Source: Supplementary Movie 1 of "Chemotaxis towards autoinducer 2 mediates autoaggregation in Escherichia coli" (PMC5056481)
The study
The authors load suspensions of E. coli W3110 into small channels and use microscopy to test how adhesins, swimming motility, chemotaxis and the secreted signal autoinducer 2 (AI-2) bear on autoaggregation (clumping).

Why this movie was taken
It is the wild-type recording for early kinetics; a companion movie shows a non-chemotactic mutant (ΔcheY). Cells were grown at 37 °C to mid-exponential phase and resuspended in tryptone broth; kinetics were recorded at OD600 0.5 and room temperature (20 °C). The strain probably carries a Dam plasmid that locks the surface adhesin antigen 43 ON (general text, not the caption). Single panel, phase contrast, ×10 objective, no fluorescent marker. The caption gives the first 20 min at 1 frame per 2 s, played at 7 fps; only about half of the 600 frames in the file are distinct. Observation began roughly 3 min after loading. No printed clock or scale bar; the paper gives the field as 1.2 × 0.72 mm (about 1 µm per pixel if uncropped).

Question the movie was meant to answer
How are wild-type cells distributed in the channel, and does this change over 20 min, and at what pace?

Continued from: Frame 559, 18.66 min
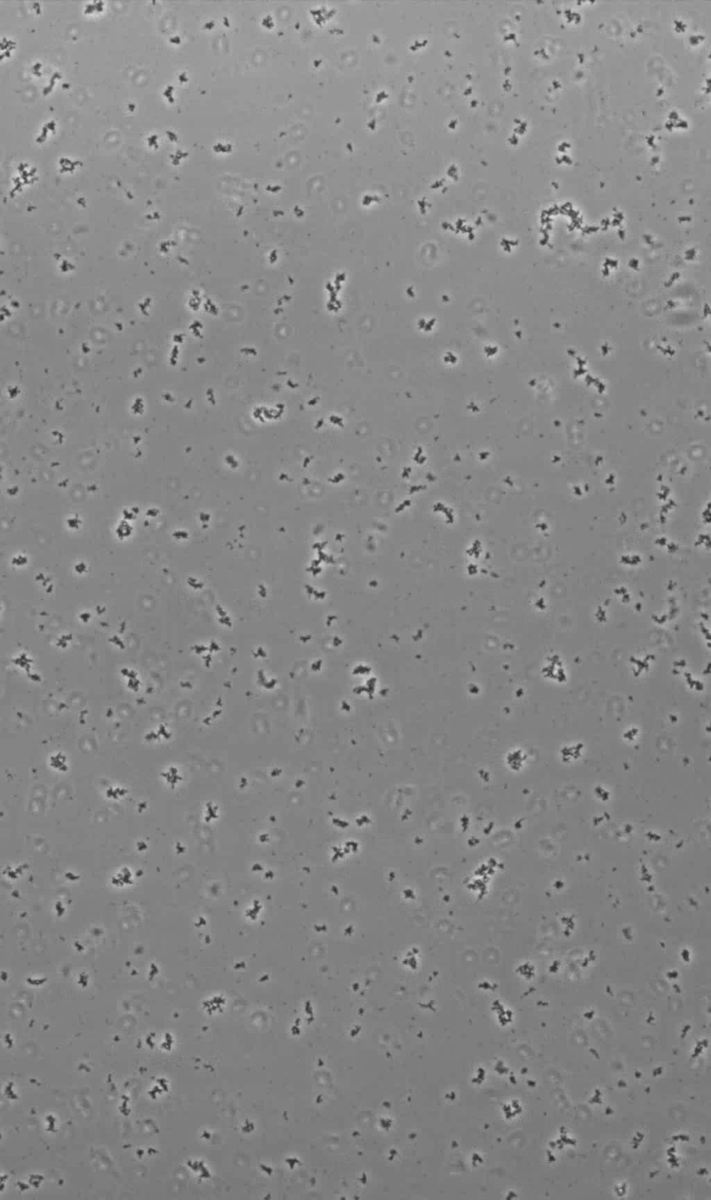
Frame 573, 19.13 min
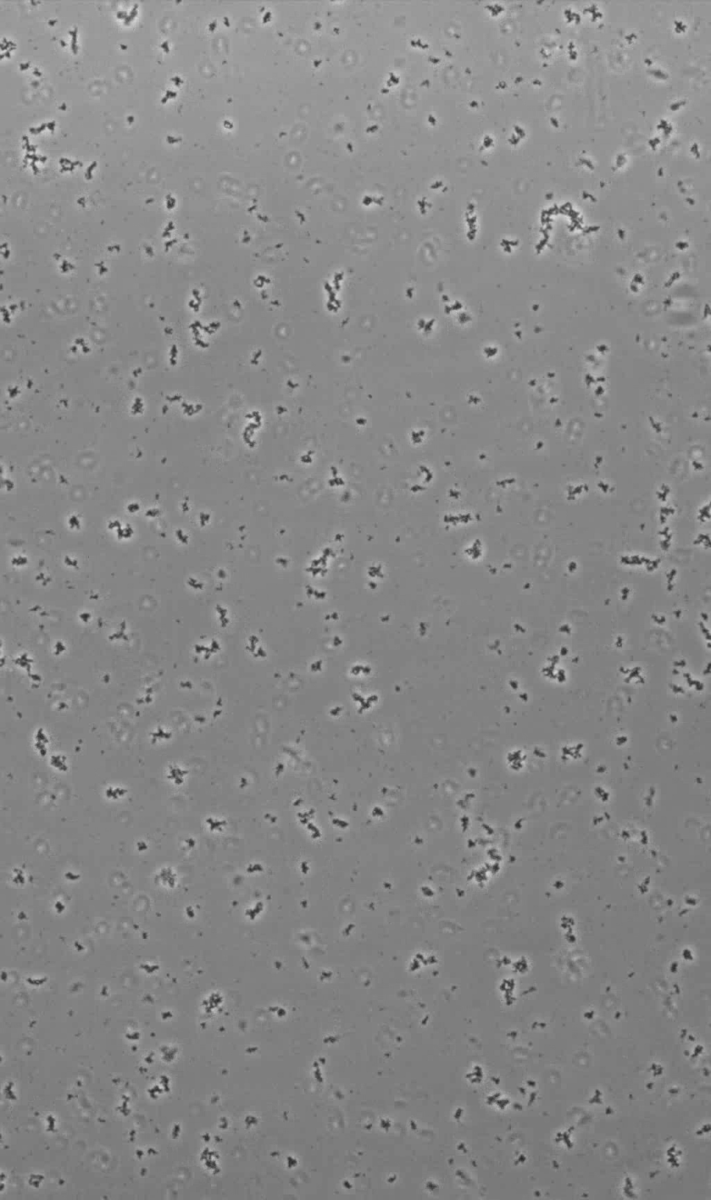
Captures now split into those that hold and those that fail. Below the field's centre, the two reunited lobes look like one body until about 18.96 min, then part within some 6 s, leaving a clear gap. The arch keeps its place with the rod-shaped group still fixed on its right arm, but the lobed cluster at the rod's tip leaves between about 18.8 and 19.0 min. On the left, above the crescent, a small settled cluster gains a neighbour on one side by about 18.9 min and a second on the other by 19.1 min, more than doubling in size. Probably the firm unions are bridged by more antigen 43 contacts, while flagellar pull or stirred flow breaks the sparse ones.

Other aggregates hold together while moving. The crescent swings from lying to upright nearly in place, and a lobed body lower down turns upright, shifts roughly 40 µm, and passes a stationary bar-shaped cluster without staying joined. The lower-right branched body nearly links with the column above it around 18.96 min, then separates.

At the far left, an elongated cluster arrives beside a settled one by 19.06 min. Gains and losses still nearly balance, without any dominant centre that would favour AI-2 recruitment.

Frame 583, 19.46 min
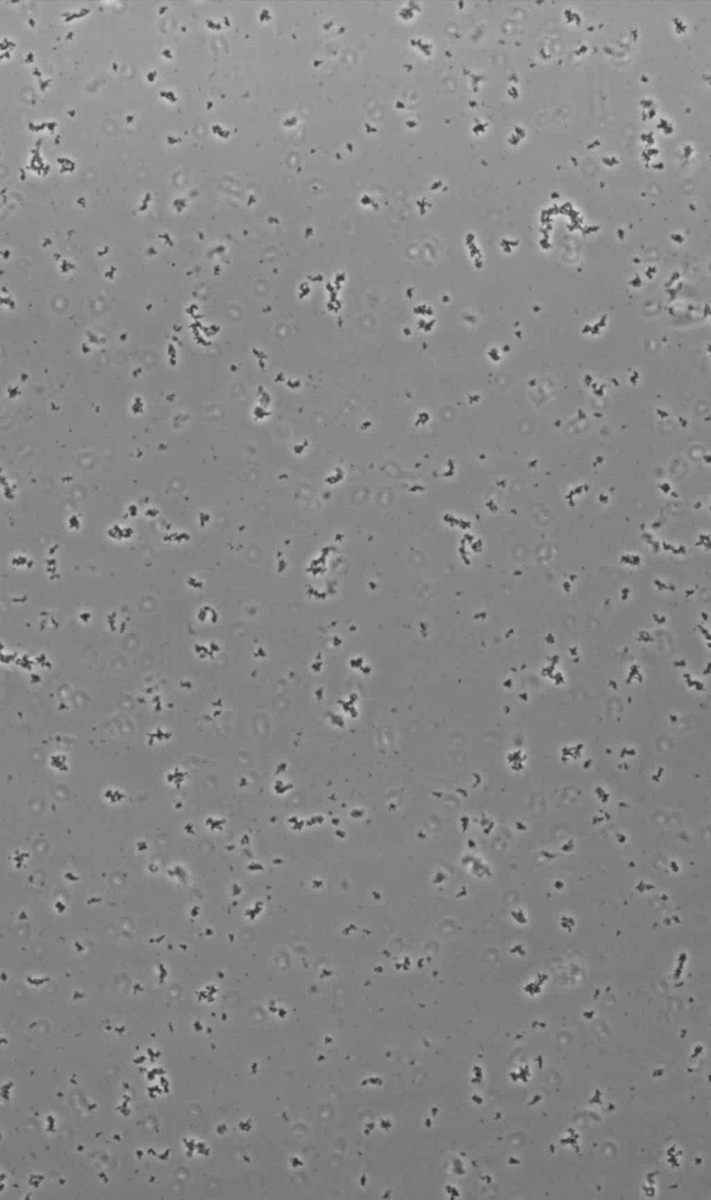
Aggregates are still exchanging partners and height, with no net surge in clumping. The lower-right branched body turns level by about 19.23 min, then blurs and stays blurred nearly in place, probably lifting off the focal plane again; this second excursion confirms it is not firmly anchored. Meanwhile, well to its upper left, a blurred cluster comes into sharp focus by 19.30 min as one small body, as if arriving from another height. Flagellar pull or stirred flow could drive both.

Between them and lower down, a compact group opens by 19.46 min into a row of separate pieces, so few antigen 43 bonds probably joined them. Above it, a folded cluster straightens into a chain reaching its neighbour, a contact too new to call bonded.

The arch persists. To its left, an elongated cluster, upright at 19.13 min, turns clockwise as seen here without reversing: it is level by about 19.4 min, touching a small settled neighbour, then slips past it and is almost upright again by 19.46 min. Half a turn in 20 s, in one piece and nearly in place, suggests an unbalanced torque, probably from flagella on its cells, stronger than that brief contact. Aggregates remain spread across the field with many small bodies between, so AI-2's role stays open.

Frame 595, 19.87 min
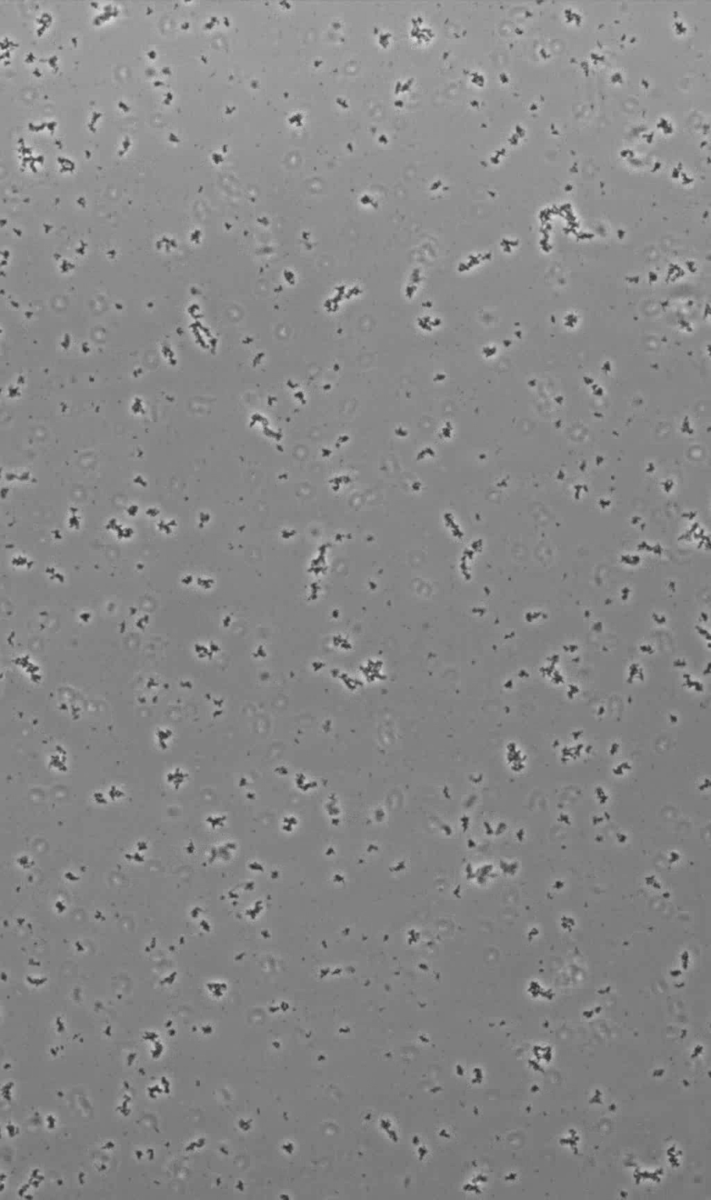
Aggregates end the recording gathering briefly, coming apart and turning, with little net growth now. Near the upper right edge, several clusters crowd together by about 19.67 min, then spread apart within some 12 s, so few were probably bonded. Below the field's centre, the two lobes that parted earlier meet again, within a loose column roughly 100 µm long from 19.60 to 19.73 min, and draw into one compact star-shaped body by 19.80 min beside a short chain.

The elongated cluster left of the arch keeps turning in the same direction, clockwise as seen here, at about 25–30° per second: more than one and a half turns in the interval, almost in place and in one piece. Its small neighbour hardly moves. A broad current should have disturbed both, so flagella on its own cells probably supply the torque, with antigen 43 holding it together. The arch itself persists.

Compared with the first minutes, cells are clearly aggregated, yet small bodies and branched clusters remain spread throughout. Coarsening ran well beyond the early minutes and levelled off only over about the last two or three. Without a dominant centre or resolved streaming, random swimming encounters suffice here; testing AI-2 chemotaxis needs the ΔcheY comparison.

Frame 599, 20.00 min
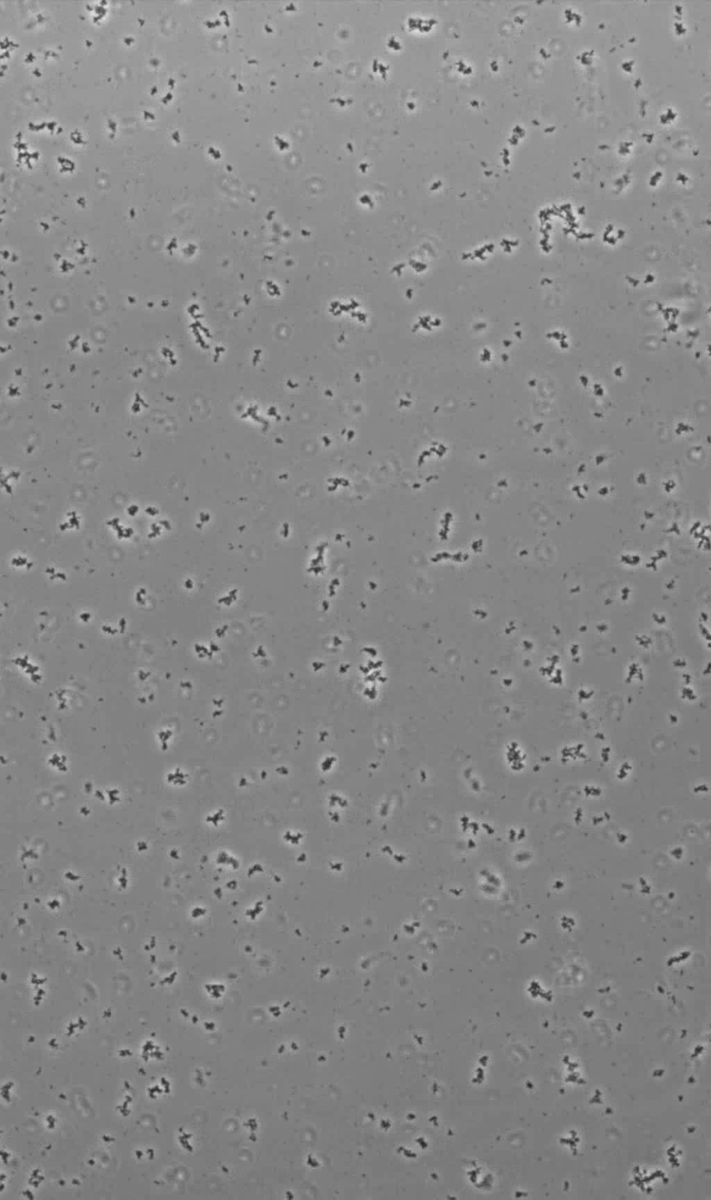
Aggregates are still turning and trading contacts as the recording ends. The elongated cluster left of the arch makes a further half turn in 8 s, again clockwise as seen here. It moves about 40–50° between frames, small enough that its direction can be followed. Unbalanced thrust from flagella on its bound cells could supply that torque. It ends touching or nearly touching its small neighbour, without clear capture.

Beside the arch's right arm, a blurred cluster comes into focus and curls up, but a gap remains. The rod-shaped group on that arm is still in place after nearly two minutes, one of the firmer captures seen. Lower down, two clusters about 25 µm apart meet by 19.93 min and still look like one curved body 4 s later, too briefly to show that antigen 43 holds them. Below the field's centre, the star-shaped body and adjoining chain draw into an upright, segmented column.

The arch persists and clusters remain scattered without a dominant centre. Wild-type cells have clearly aggregated within 20 min, but this movie alone cannot separate AI-2 chemotaxis from random swimming encounters.

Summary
*E. coli* cells collide by swimming, and surface adhesins, probably antigen 43, can hold them together once they touch. At 0 min cells were dispersed almost evenly. Small multicellular clusters appeared within the first minute and were plain by about 1.7 min. By 5 min the single-cell background had thinned and branched clusters were common.

Growth continued steadily to about 14.5 min, then slowed, and was flat from about 17.5 min, as clusters met, joined, bent and split. The upper-right aggregate shows how a large body is built: recognisable from about 5 min, it gained a cluster at 11.2 min, shed another at 14.4 min, then swung over at 16.25 min and fused with two neighbours into an arch by 16.42 min, which gained a rod-shaped group near 18.1 min. Other contacts failed after a minute or more, such as the forked merger that broke at 17.69 min. Clusters travelled at up to 2–3 µm/s, probably through attached flagella or flow stirred by swimmers, and some changed height. At 20 min, clusters of many sizes remained scattered among small bodies.

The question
Wild-type cells go from a near-uniform scatter (0.00 min) to many separate, branched clusters (11.44 min) spread through the channel without a dominant centre (20.00 min). In-focus bodies fall from about 1,900 to 1,250 at 10 min and 860 at the end. Their area-weighted mean size rises from about 15 µm² to 37 at 5 min, 54 at 10 min, 70 at 14.7 min and 81 at 17.8 min, then levels as gains and losses balance.

The movie answers clearly whether the distribution changes, and gives a pace with caveats: sizes are projected areas, and in the first minutes settling and focus add to the apparent growth. It cannot show whether chemotaxis, AI-2 or antigen 43 is responsible. In the companion ΔcheY movie the same measure reaches only about 35 µm² by 20 min, a size the wild type passed near 4–5 min, so losing CheY goes with much slower aggregation. But ΔcheY cells also swim without normal tumbling, and fewer bodies are in focus at the start, so this comparison does not isolate AI-2. Other work reports that chemotaxis to AI-2, sensed through LsrB and Tsr, enhances antigen 43-mediated aggregation (PMC8632791, PMC7918475).

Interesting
First, the elongated cluster left of the arch rotated almost in place from about 19.1 min to the end, always in the same direction, at about 25–30° per second after 19.5 min. Flagella on bound cells could supply a net torque. I am confident of the rotation and fairly confident of its direction, less so of its cause. Faster imaging with labelled flagella, and paralysed ΔmotA cells, would test it.

Second, large aggregates grew by docking of ready-made clusters rather than cell by cell, as the three-part arch did within about 10 s, yet junctions of similar age elsewhere broke. The number of bonds formed at contact may decide which unions last. I am confident of the mergers, less so of this explanation. Three-dimensional imaging with varied antigen 43 levels would help.

Third, clusters seem to leave and re-enter focus whole, as the lower-right body probably did at 18.26–18.66 min. Swimmers may resuspend settled aggregates and so renew encounters. My confidence is moderate; z-stack tracking, and adding non-motile clusters to swimming cells, would separate stirred flow from self-propulsion.

